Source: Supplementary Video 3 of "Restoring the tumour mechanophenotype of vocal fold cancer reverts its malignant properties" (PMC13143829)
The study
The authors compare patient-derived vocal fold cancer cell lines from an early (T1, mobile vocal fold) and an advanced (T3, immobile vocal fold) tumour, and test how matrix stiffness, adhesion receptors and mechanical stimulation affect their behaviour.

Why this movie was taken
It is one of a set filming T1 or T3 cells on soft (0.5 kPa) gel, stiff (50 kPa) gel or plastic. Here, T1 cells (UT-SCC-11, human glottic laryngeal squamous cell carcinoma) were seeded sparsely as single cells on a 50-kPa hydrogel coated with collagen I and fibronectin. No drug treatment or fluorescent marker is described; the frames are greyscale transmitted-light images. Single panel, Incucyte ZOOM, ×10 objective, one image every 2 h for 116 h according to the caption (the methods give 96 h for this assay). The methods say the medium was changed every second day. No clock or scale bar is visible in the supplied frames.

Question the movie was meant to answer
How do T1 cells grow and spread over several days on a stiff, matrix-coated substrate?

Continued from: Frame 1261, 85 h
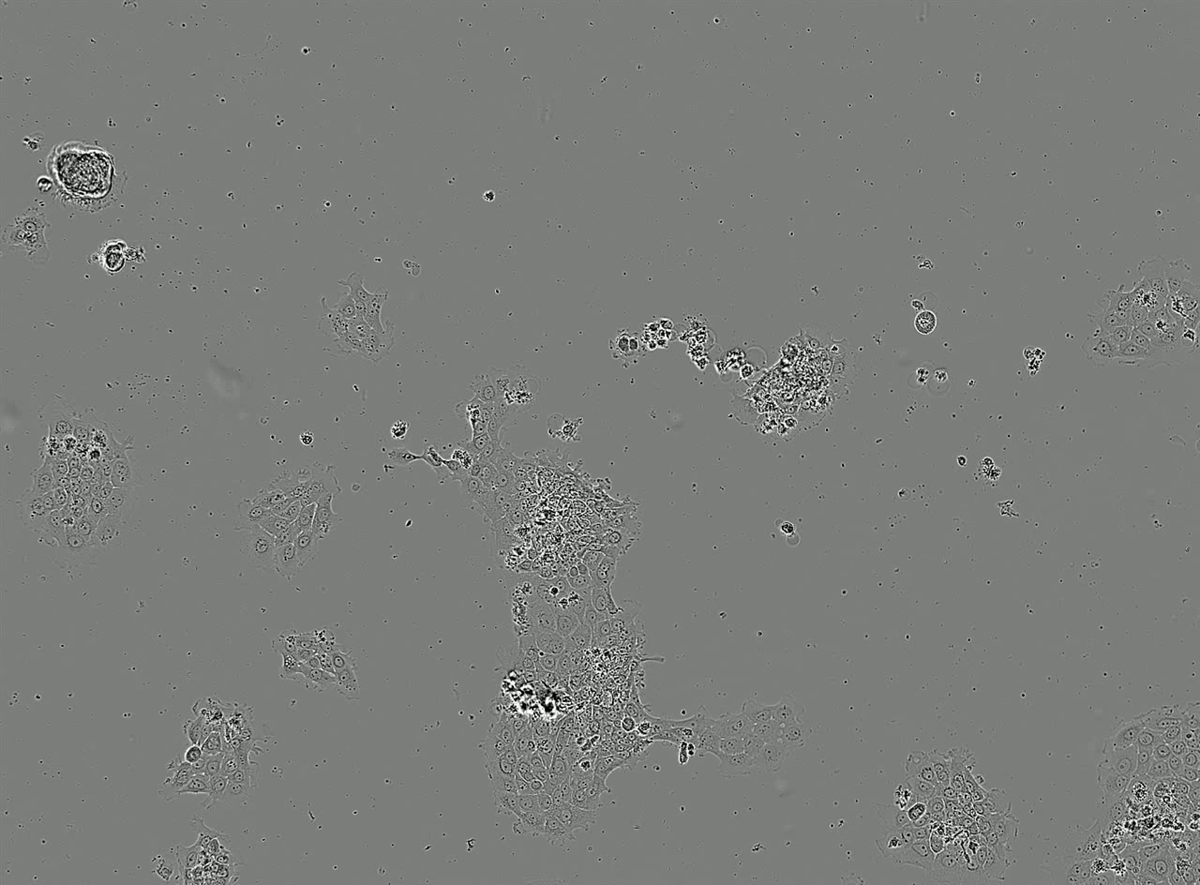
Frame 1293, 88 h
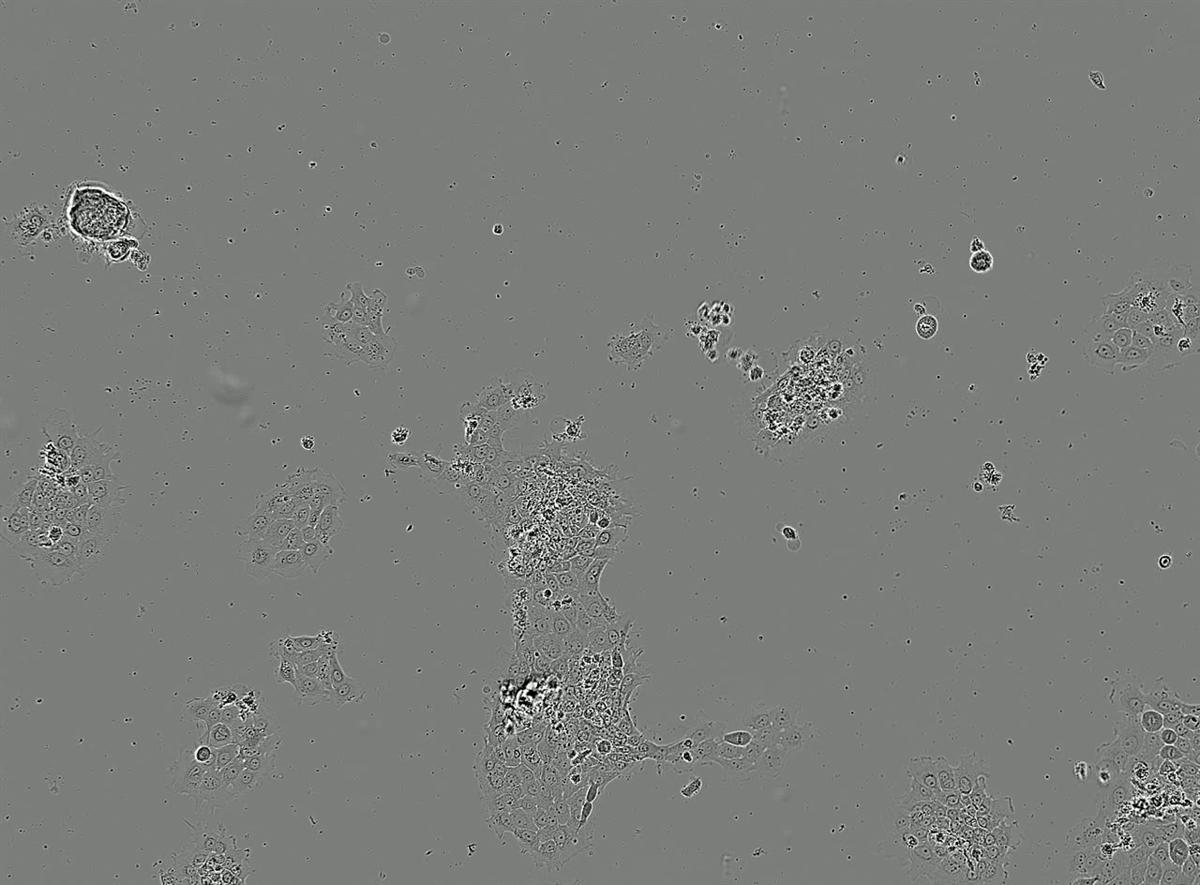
The T1 cells now mostly rebuild their grip on the matrix. The rounded pair at the far end of the refractile clusters flattens into a small spread group with a ruffled margin, so these cells stayed viable and had not detached for good. Division or temporary contraction fits better than death. The neighbouring rounded clusters do not respread. The refractile colony widens its thin lamella, as expected if new integrin adhesions form at its rim while its centre stays piled up.

The spheroid shows no respreading yet; it shifts toward the lower small aggregate and now touches it, so attachments probably still pull on it.

Division now shows directly. In the column's own drawn-out lower arm, a cell swells into a dark, sharply bounded spindle crossed by a bar, as expected of chromosomes on a metaphase plate. On the column's lower flank, two dark cells lie end to end where none stood at 85 h, probably new daughters. Several large round cells in the island at the lower far corner may also be in mitosis. The column holds its place, its flank still scalloped between anchored points, and the stretched tip cells remain attached.

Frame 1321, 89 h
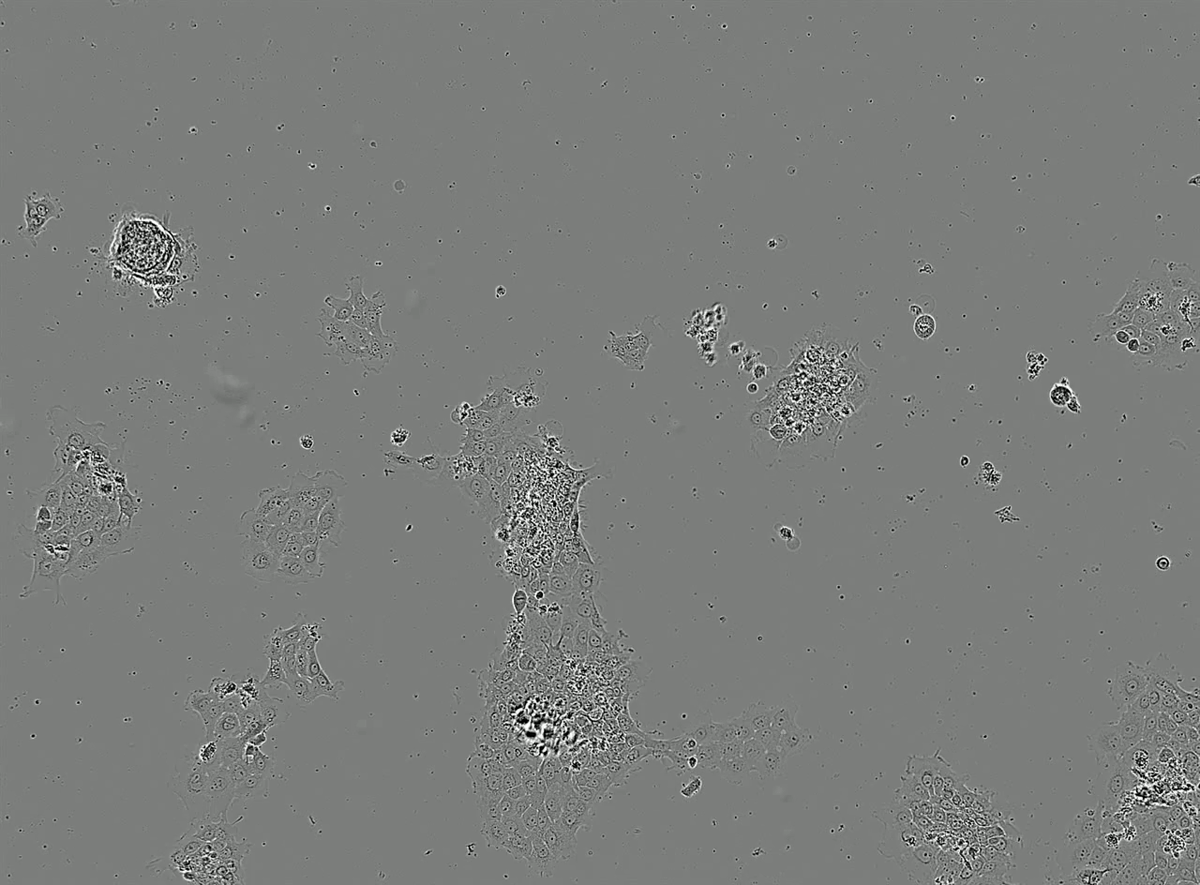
The T1 spheroid now respreads: a thin lamella surrounds much of its rim, and a flattened, nucleated cell lies on its inner flank. Its cells therefore survived the collapse, probably forming new integrin adhesions at the edge while cadherin junctions and contraction keep the core piled up. It also shifts away from the small spread group beside it, carrying its attached aggregate along, while nearby debris stays put. New traction on its inner side could explain this.

Division gains further support. Near the edge of the far-right island, where all cells lay flat at 88 h, two small, round, touching cells of equal size stand where one flat cell was, as expected just after cytokinesis. In the far left island, a dark pair has appeared, possibly daughters. The barred cell in the column's lower arm is gone, replaced by flat cells, consistent with a completed mitosis.

Meanwhile the column's upper flank retracts to a taut edge, and the islands to its lower left link into a chain, so contraction and merging continue.

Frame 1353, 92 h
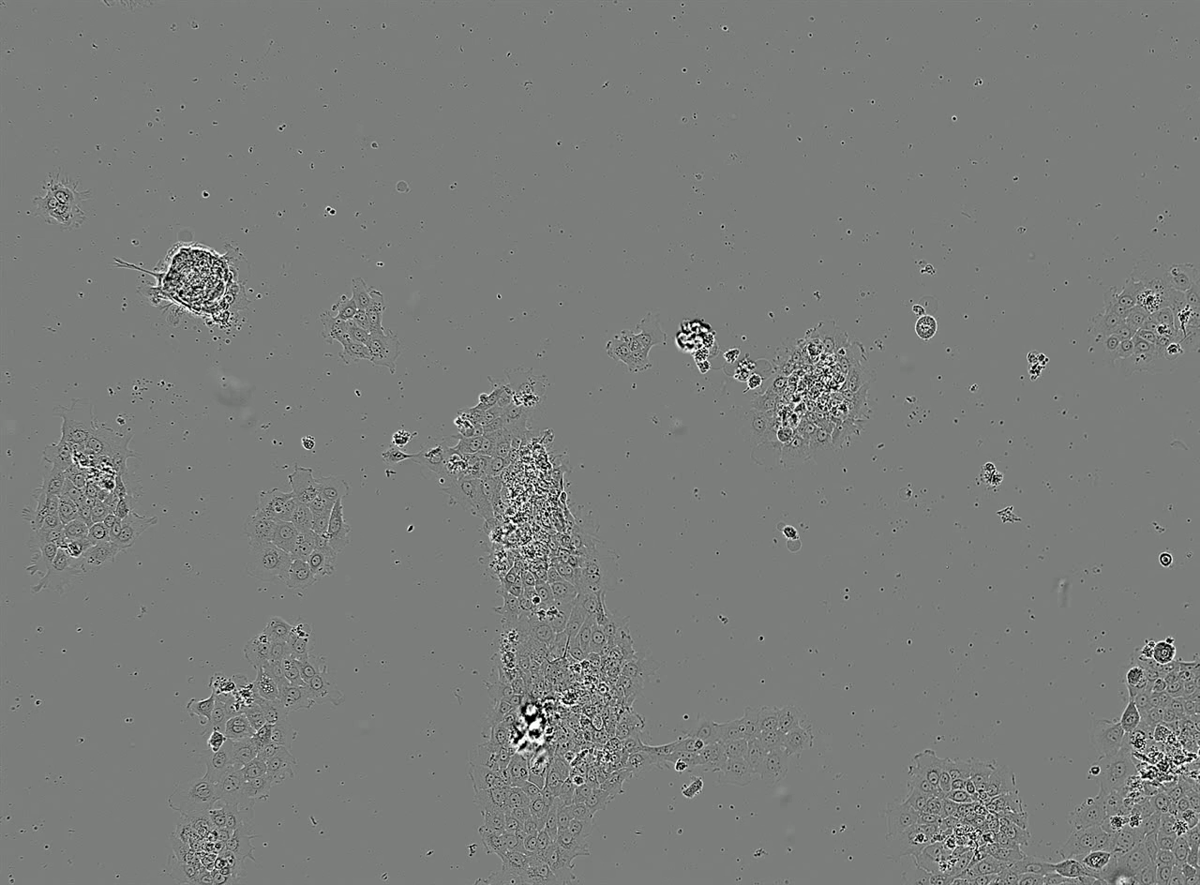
The respread T1 spheroid now travels, moving well away from the small spread group while nearby debris stays put. Thin, straight strands trail behind it, probably retraction fibres still held by old rear adhesions, so traction at its other side seems to win over the rear grip. The core stays piled up, meaning that cohesion survives the move. The small group rounds up with a radially spiked margin.

Division is now well supported: the two small round cells in the far-right island have flattened side by side into two equally small, nucleated cells at the same site, so these are almost certainly sister cells that have re-adhered within 2 h. The dark cell on the column's flank, which had a bar across it resembling a metaphase plate, is also gone.

Contraction continues. The column's upper flank withdraws its pointed anchors into a smoother edge. The lower far-corner colony pulls back its upper lamella, leaving drawn-out cells along its flank, while a thin cell strand now bridges it to its neighbour. The loose rounded cluster compacts into a ball without spreading, so its viability remains doubtful.

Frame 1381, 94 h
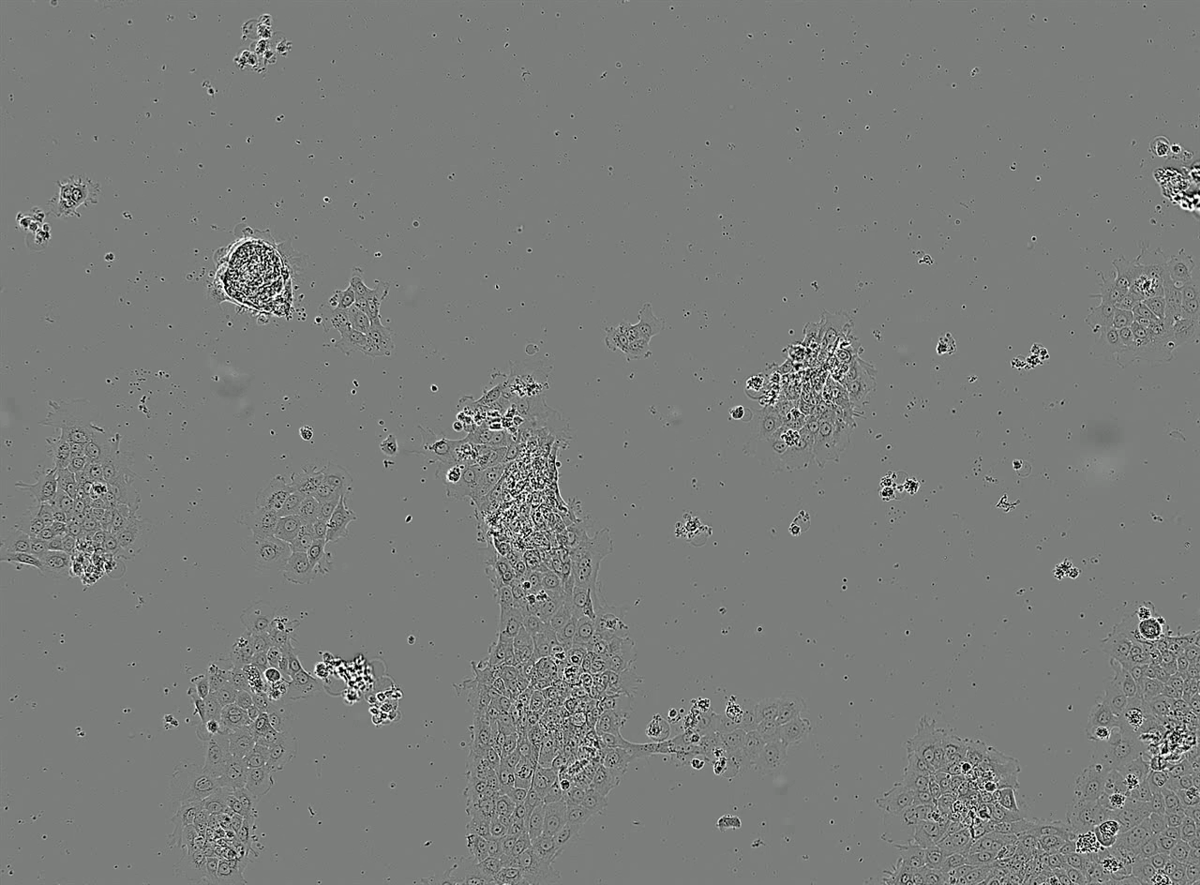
Loosely held and anchored T1 cells now separate. The ball beside the refractile colony and the dense clump over the lower column vanish, while loose refractile clusters appear in several open areas within one interval. So many simultaneous jumps, with the flat islands staying in place, suggest fluid movement, probably a medium change (done every second day), rather than migration. The ball reported as compacting was thus weakly attached at best, and some refractile piles probably held shed or dying cells.

The spheroid loses its trailing strands, rounds up and moves up to the neighbouring small island. Released rear adhesions and traction could explain this, but flow may have helped.

The anchored sheets keep remodelling. The column extends broad lamellae along its far flank, although its upper edge stays taut. The outermost tip cell rounds up apart from its partner, which retracts but leaves fine fibres, so that connection did fail. The two lower far-corner colonies widen their thin bridge into a continuous sheet, as expected when new cell junctions spread along a contact.

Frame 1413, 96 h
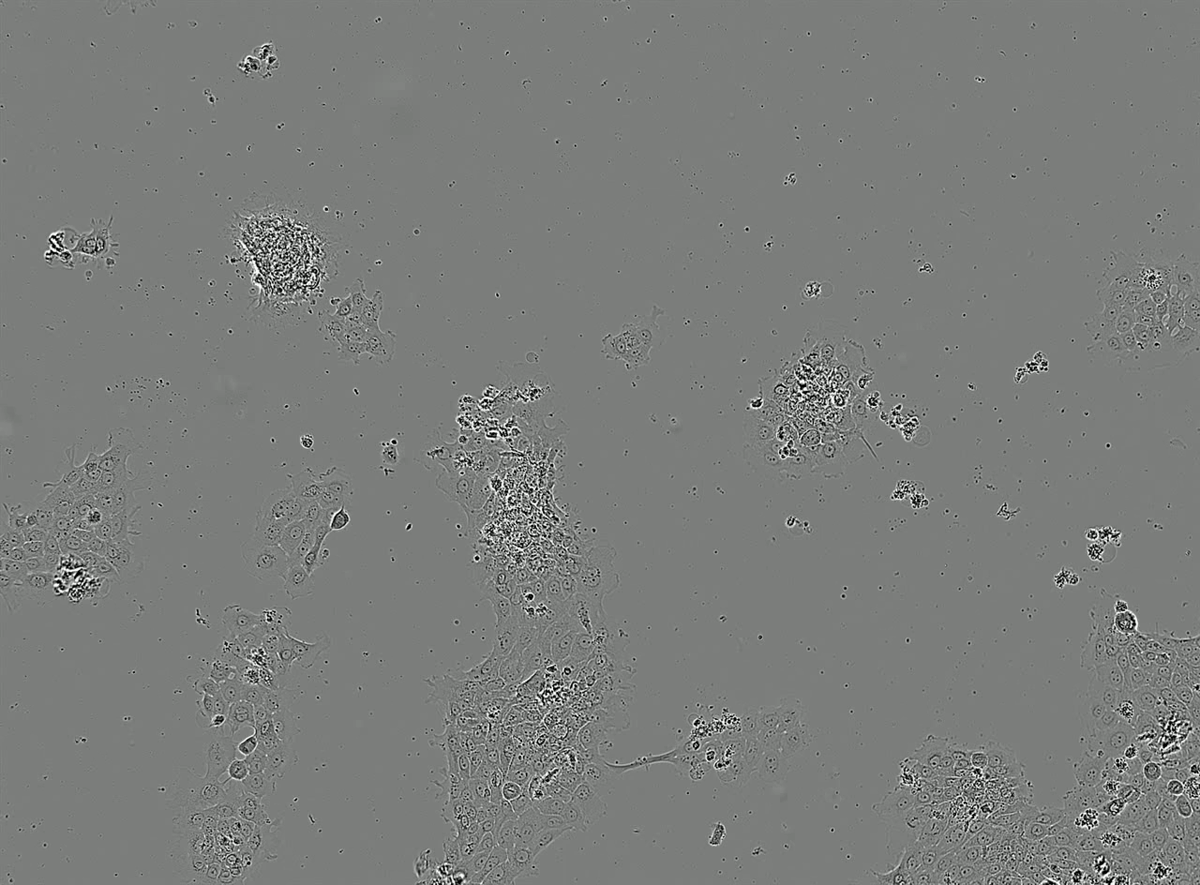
The T1 spheroid grips the matrix again: its smooth rim loosens into a broad, rough-edged mass with a thin lamella all round, even though its core stays piled up. Its cells probably form new integrin adhesions and partly relax the cortical tension that had rounded them, so its earlier shift need not have been only flow. The small spiky group beyond it also flattens and now touches a refractile cluster.

One cell on the flank of the island beside the column balls up while staying tethered to its neighbours, and several round cells appear in the lower-left chain and the lower far-corner colony. Mitotic rounding is likely, though daughters are not yet seen.

The column spreads lamellae along both its upper and lower near flank, but the junction with its own drawn-out lower arm thins into a tapering strand, so that junction may be failing. The far-left island pulls in to a spiked edge. Loose clusters jump or vanish again, confirming that many are unattached, while the detached tip cell remains unspread.

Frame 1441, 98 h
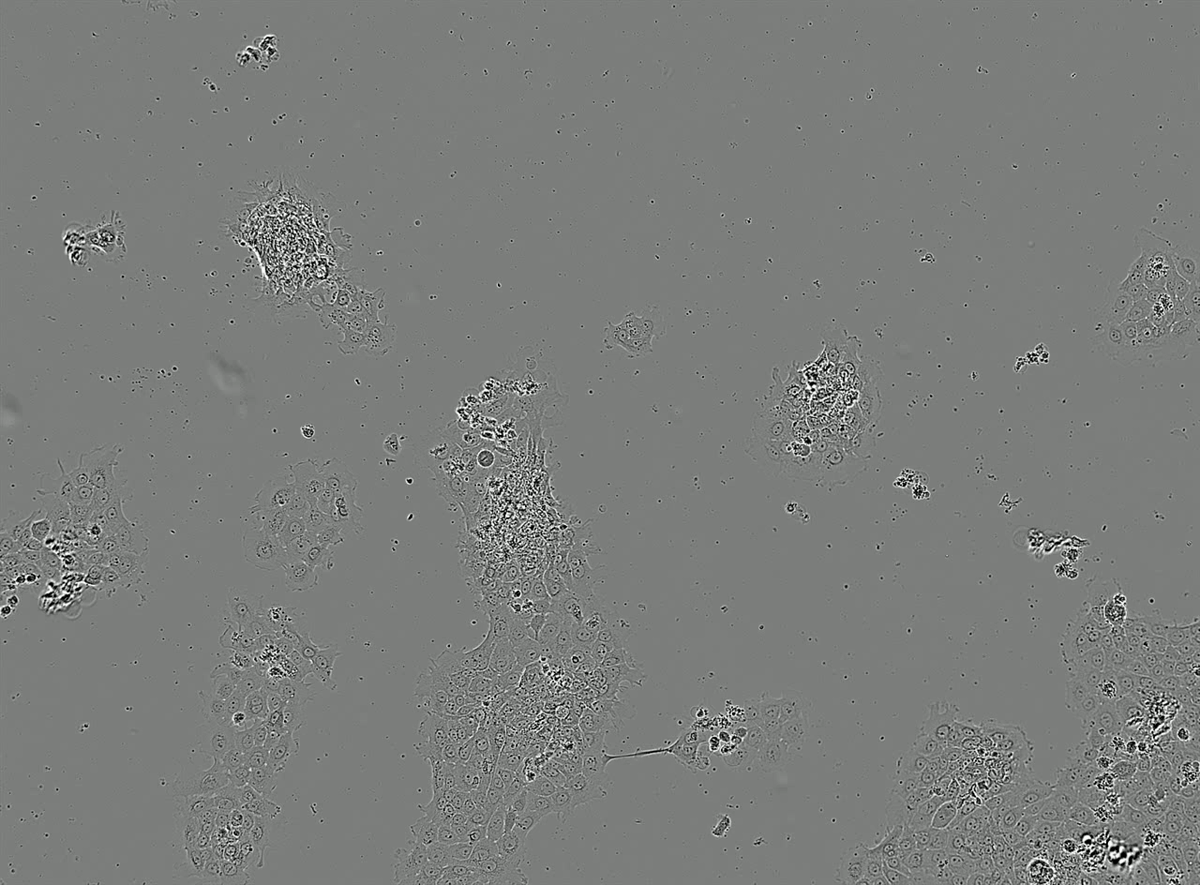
The T1 spheroid now fuses with the small flat island beside it. Cells on that side flatten into the island, leaving no clear gap, while the opposite, upper rim pushes a spiked lamella outward over open matrix. The core stays about as broad as before, so the mass spreads at both ends rather than being drawn bodily into the contact. New cadherin junctions probably seal the join, with integrin adhesions supporting the free rim. Because the island stays in place, flow is a poor explanation.

Mitosis also gains support: the balled cell on the island beside the column, the round cells in the lower-left chain and several in the lower far-corner colony are replaced by flattened cells within 2 h, though daughters cannot be traced individually. A new large round cell stands in the upper column.

The far-corner colonies advance broad lamellae along their free edges, and the sheet joining them fills out. In contrast, the column's link to its lower arm thins to a straight, taut thread, still intact, as expected of a junction under rising tension. The far-right island narrows while extending a lamella upward, and the small spiky group contracts again, so spreading remains reversible.

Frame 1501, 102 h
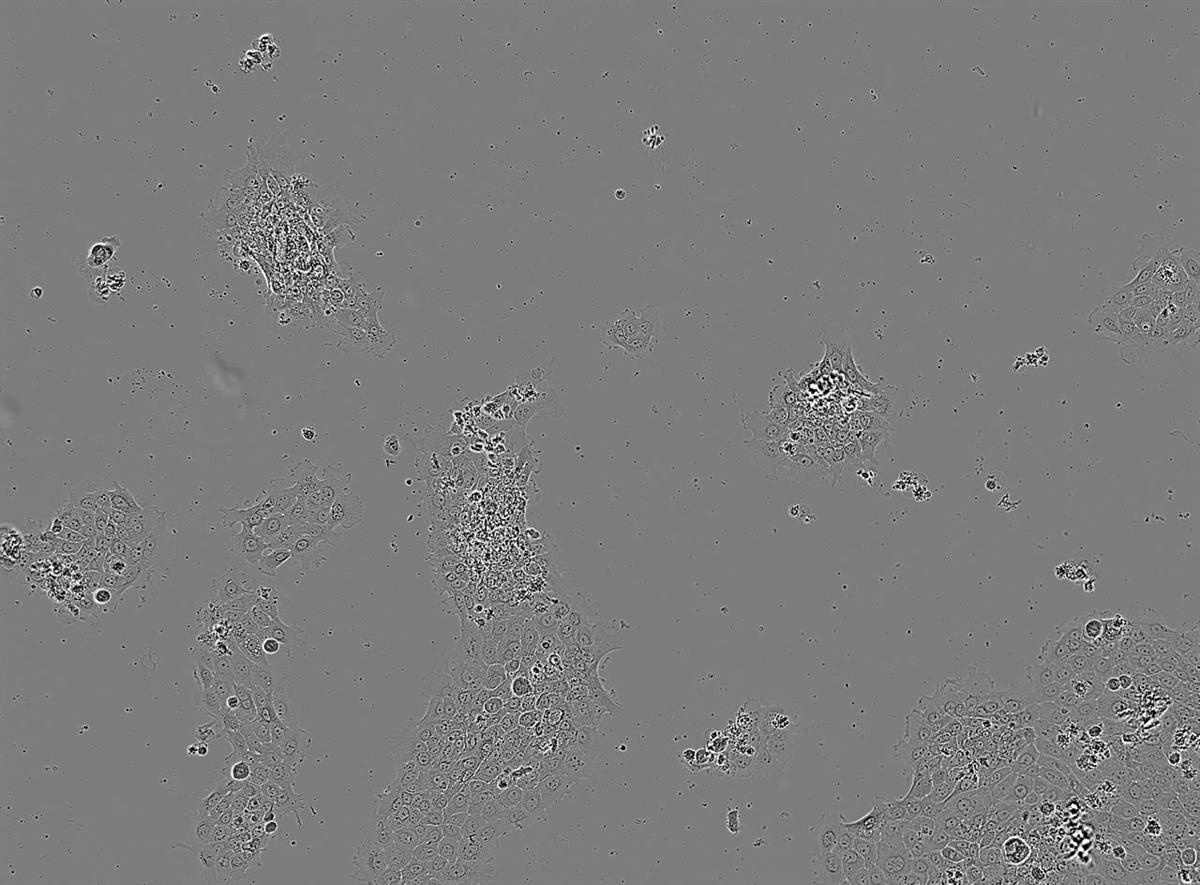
The overstretched junction between the T1 column and its own lower arm now fails. The thread lengthens slightly by 100 h as the column's flank withdraws, and it is gone by 102 h. The arm's near tip then rounds into refractile cells, while the column's lower part shifts the opposite way, consistent with two contractile groups pulling apart until the link or its anchorage broke. Higher on that flank, a smooth concave edge forms between two anchored points, again suggesting edge tension.

Division is well supported at the arm's far end, where two equal round cells stand touching at 100 h. By 102 h they are gone, though a refractile clump there obscures the daughters' fate. The barred round cell in the upper column disappears by 100 h, and other rounded cells appear in the column and lower-left chain.

The former spheroid opens into a sheet, with flat, nucleated cells and lamellae reaching away from its island, so adhesion now outweighs compaction there. The far-corner colonies close their notch, becoming one continuous sheet.

